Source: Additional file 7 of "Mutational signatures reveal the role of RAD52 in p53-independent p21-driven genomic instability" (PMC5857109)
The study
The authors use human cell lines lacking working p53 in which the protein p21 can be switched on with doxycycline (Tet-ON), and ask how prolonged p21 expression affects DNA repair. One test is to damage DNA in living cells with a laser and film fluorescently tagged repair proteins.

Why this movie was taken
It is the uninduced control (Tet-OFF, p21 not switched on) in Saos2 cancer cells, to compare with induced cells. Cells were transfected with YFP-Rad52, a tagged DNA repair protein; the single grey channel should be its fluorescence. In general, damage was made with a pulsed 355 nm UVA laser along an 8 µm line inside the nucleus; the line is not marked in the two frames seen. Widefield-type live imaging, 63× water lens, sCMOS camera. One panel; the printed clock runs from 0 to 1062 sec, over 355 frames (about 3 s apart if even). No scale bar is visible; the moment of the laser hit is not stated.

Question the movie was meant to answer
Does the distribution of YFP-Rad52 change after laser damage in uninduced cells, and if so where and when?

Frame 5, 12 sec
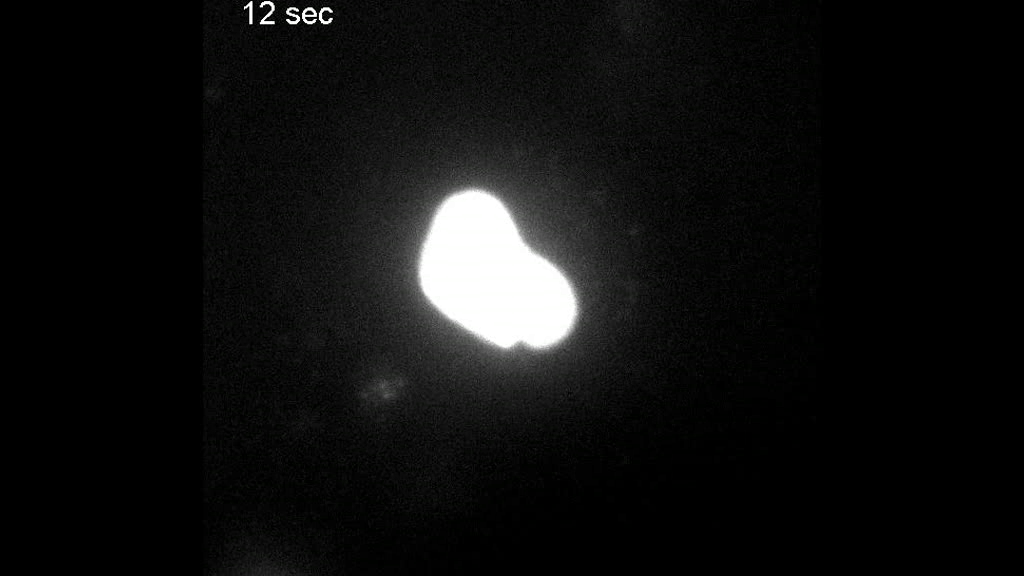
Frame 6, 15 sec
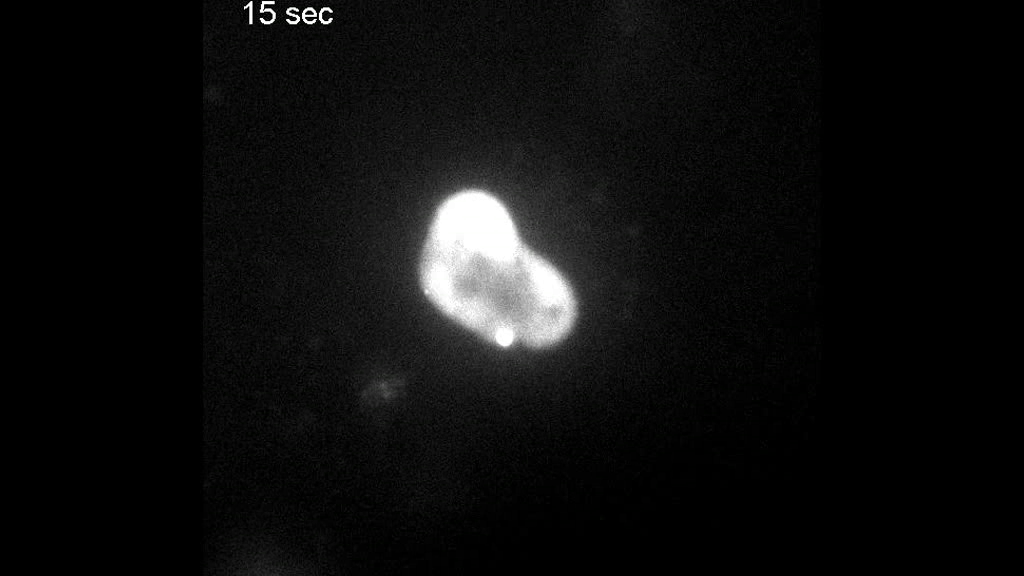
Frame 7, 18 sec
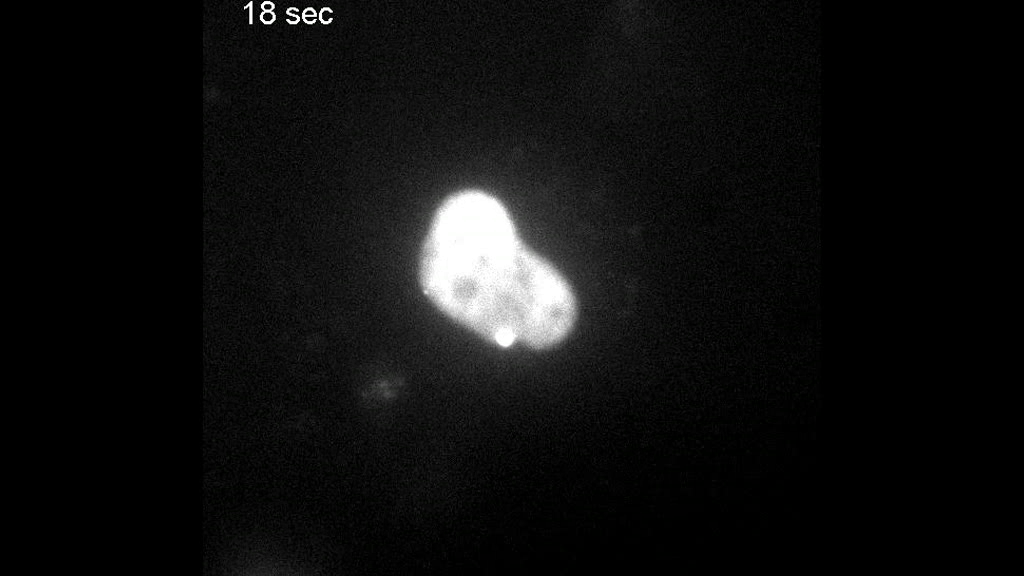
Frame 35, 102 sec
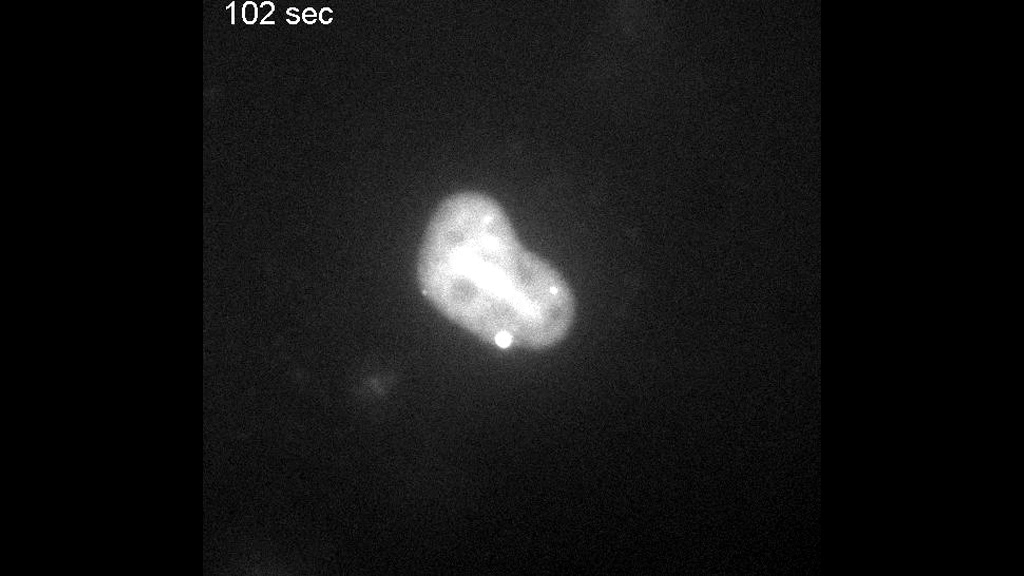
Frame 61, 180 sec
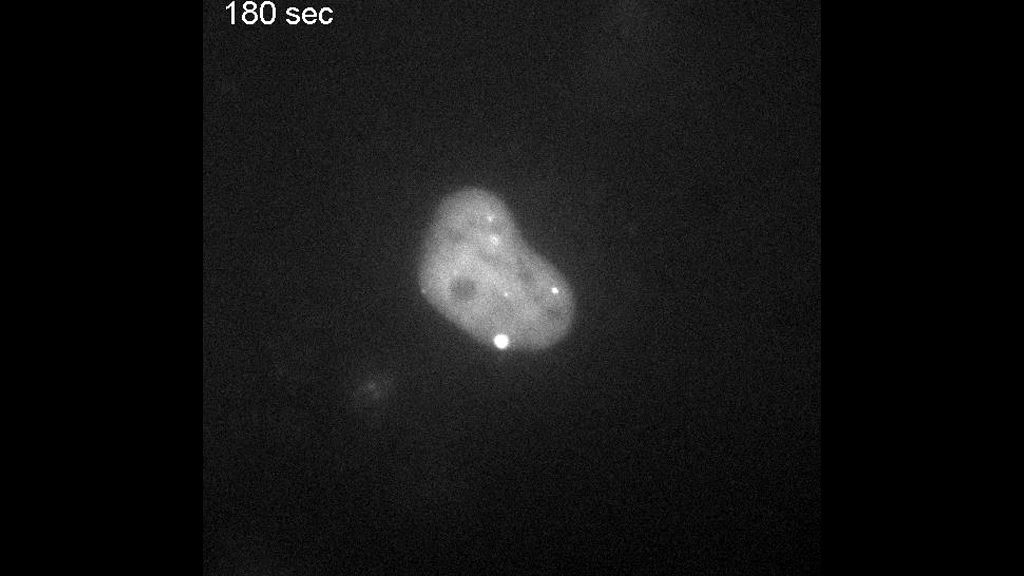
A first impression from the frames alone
Rad52 capture on the laser track starts within seconds and is lost within about three minutes. Seen: a ridge stands in the right lobe by about 21-30 s, a sharp straight band is clear at 90-102 s, it weakens by 120-150 s, is nearly gone at 180 s and lost by about 200 s. It overlies the zone bleached darkest at 15 s, so protein must have moved in. Established: extensive resection takes minutes, whereas poly(ADP-ribose) signalling and local chromatin loosening at laser damage rise within seconds and fall over minutes. Inference: Rad52 may be held by an early transient state (PAR, a PAR-seeded condensate, RNA-DNA hybrids or opened chromatin) rather than by long single strands. The earlier notes compare this with companion movies whose bands last beyond eight minutes, so band lifetime, not only recruitment, may be what differs between cells.

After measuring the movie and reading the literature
Repair protein quickly gathers on laser damage
After laser damage the repair protein Rad52 gathered along the damaged line within seconds in all four filmed cells, but this movie is too overexposed to show that it was then lost, and the paper already plots the rise and partial fall.

Two limits come first. The disappearance of the band in this movie is not established, and none of the proposed mechanisms is tested by any movie of the paper.

Rad52 is usually placed late in break repair because it works on resected single strands. The first reader saw it on a laser track within seconds and gone by about 200 s, and proposed an early, transient holding state.

Fast arrival holds: 4 of 4 Rad52 cells. In this cell the laser strip is darker than its flanks at 15 s (0.91) and brighter by 18-24 s (1.05-1.08). In the three companion cells the band rises above every one of 200 random lines.

The rest of the visible time course is largely display. Band pixels are clipped from 24 to about 90 s and every pre-laser frame is saturated. When I clipped an unsaturated companion movie in the same way, a truly falling band appeared to rise slowly. The sharpening up to 102 s therefore says little about Rad52.

After clipping ends, the ratio does fall, from 1.176 at 126 s to 1.079 at 195 s. But 8-10% of random lines in the same nucleus change as much, and the whole-axis ridge climbs back from 1.107 to 1.166 by 450-585 s. An earlier draw had given 2.7%; I keep the stricter one. 'Lost' is not supported.

In the companions part of the signal leaves within minutes and part stays, in 3 of 3: excess over pre-laser goes from 0.75 to 0.30 to 0.21 (Saos2 ON), 0.48 to 0.43 to 0.20 (Li-Fraumeni ON), and 0.30 to 0.18 and then up to 0.38 (Li-Fraumeni OFF, dim) at 30-90, 190-220 and 480-540 s.

The source paper plots this. Fig. 5c shows this very cell and five-cell means: uninduced Saos2 peaks near 60-70 s, declines to about 1.2 by roughly 250 s, then stays flat. The passages read do not discuss the fall. Neither supplement showed further kinetics in the passages found.

The nearest paper opened, PMC10516656, reports a rapid, transient, resection-independent, transcription-dependent first RAD52 wave on laser tracks, then a slow EXO1-dependent one. I judge it about 60% likely that the arrival seen here is that wave; PAR and chromatin loosening remain untested alternatives. Nothing new is left that these movies establish, so I score it low.

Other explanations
(1) Display clipping makes most of the visible time course in this movie (the sharpening to 102 s): about 80% for the rise in contrast, shown possible by artificially clipping a companion movie. It cannot explain the unclipped companion bands. (2) The apparent fall from 126 to 195 s is nuclear texture or shape change: about 30%; 8-10% of random lines do as much. (3) Photobleaching: about 15% as main cause of the fall; uniform bleaching cancels in the ratio, but slow-exchanging bound molecules need not, and nuclear signal fell from 169 to 93 between 120 and 240 s. (4) PAR, PAR-seeded condensate or chromatin opening holds Rad52: about 20%, untested, can co-occur with the transcription route. (5) Any YFP-tagged nuclear protein would do this: about 5-10%, untested; Polk is a repair protein, not a neutral control. (6) Band lifetime differs with p21: not testable, one cell per condition and a saturated baseline here. Probabilities overlap.

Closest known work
Nearest, opened by passages: PMC10516656, GFP-RAD52 on laser tracks in living HCT116 and U2OS. Same: seconds-scale arrival, a transient first wave within about 1 min, described as resection-independent and transcription- and ARID1A-dependent, then a slower persistent EXO1-dependent wave. Differs: 800 nm multiphoton laser, other cells, no p21. It cites earlier reports of transcription dependence (its refs 8, 10; not opened). What is left as new here: nothing that these movies establish. Others: PMC6175878 (opened) RAD52 recruited through R loops and CSB after ROS; no laser time course in passages read. PMC7275041 (opened; only the abstract returned) RAD52 localisation needs TRDMT1/m5C RNA. PMC3408406 (opened) Rad52 foci after ions take about 10 min to hours, slower than here. PMC4028083 (opened) nothing on Rad52 found. PMC10354178 (opening only) PARP promotes Rad52 assembly at damaged forks.

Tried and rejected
Peak height and time in this movie: rejected, clipped until about 120 s, and clipping shifts them. 'Lost by 200 s': rejected, ridge persists and rises at 450-585 s. My first significance figure (2.7% of random lines): replaced by 8-10% from a second draw that avoids the edge and the bright dot. Late rise in this cell and in Li-Fraumeni OFF (0.18 to 0.38 above pre-laser) as the published second wave: not claimed, both at very low grey levels. Difference map against late frames: dominated at edges by shape change. Single laser frames where the nuclear mask failed (files 8, 9) were ignored. Companion random lines also vary late in Saos2 ON (7% and 3% reach the band's excess at 300-400 and 480-540 s), so its residual is less certain than in Li-Fraumeni ON (0%) and OFF (0.5%).

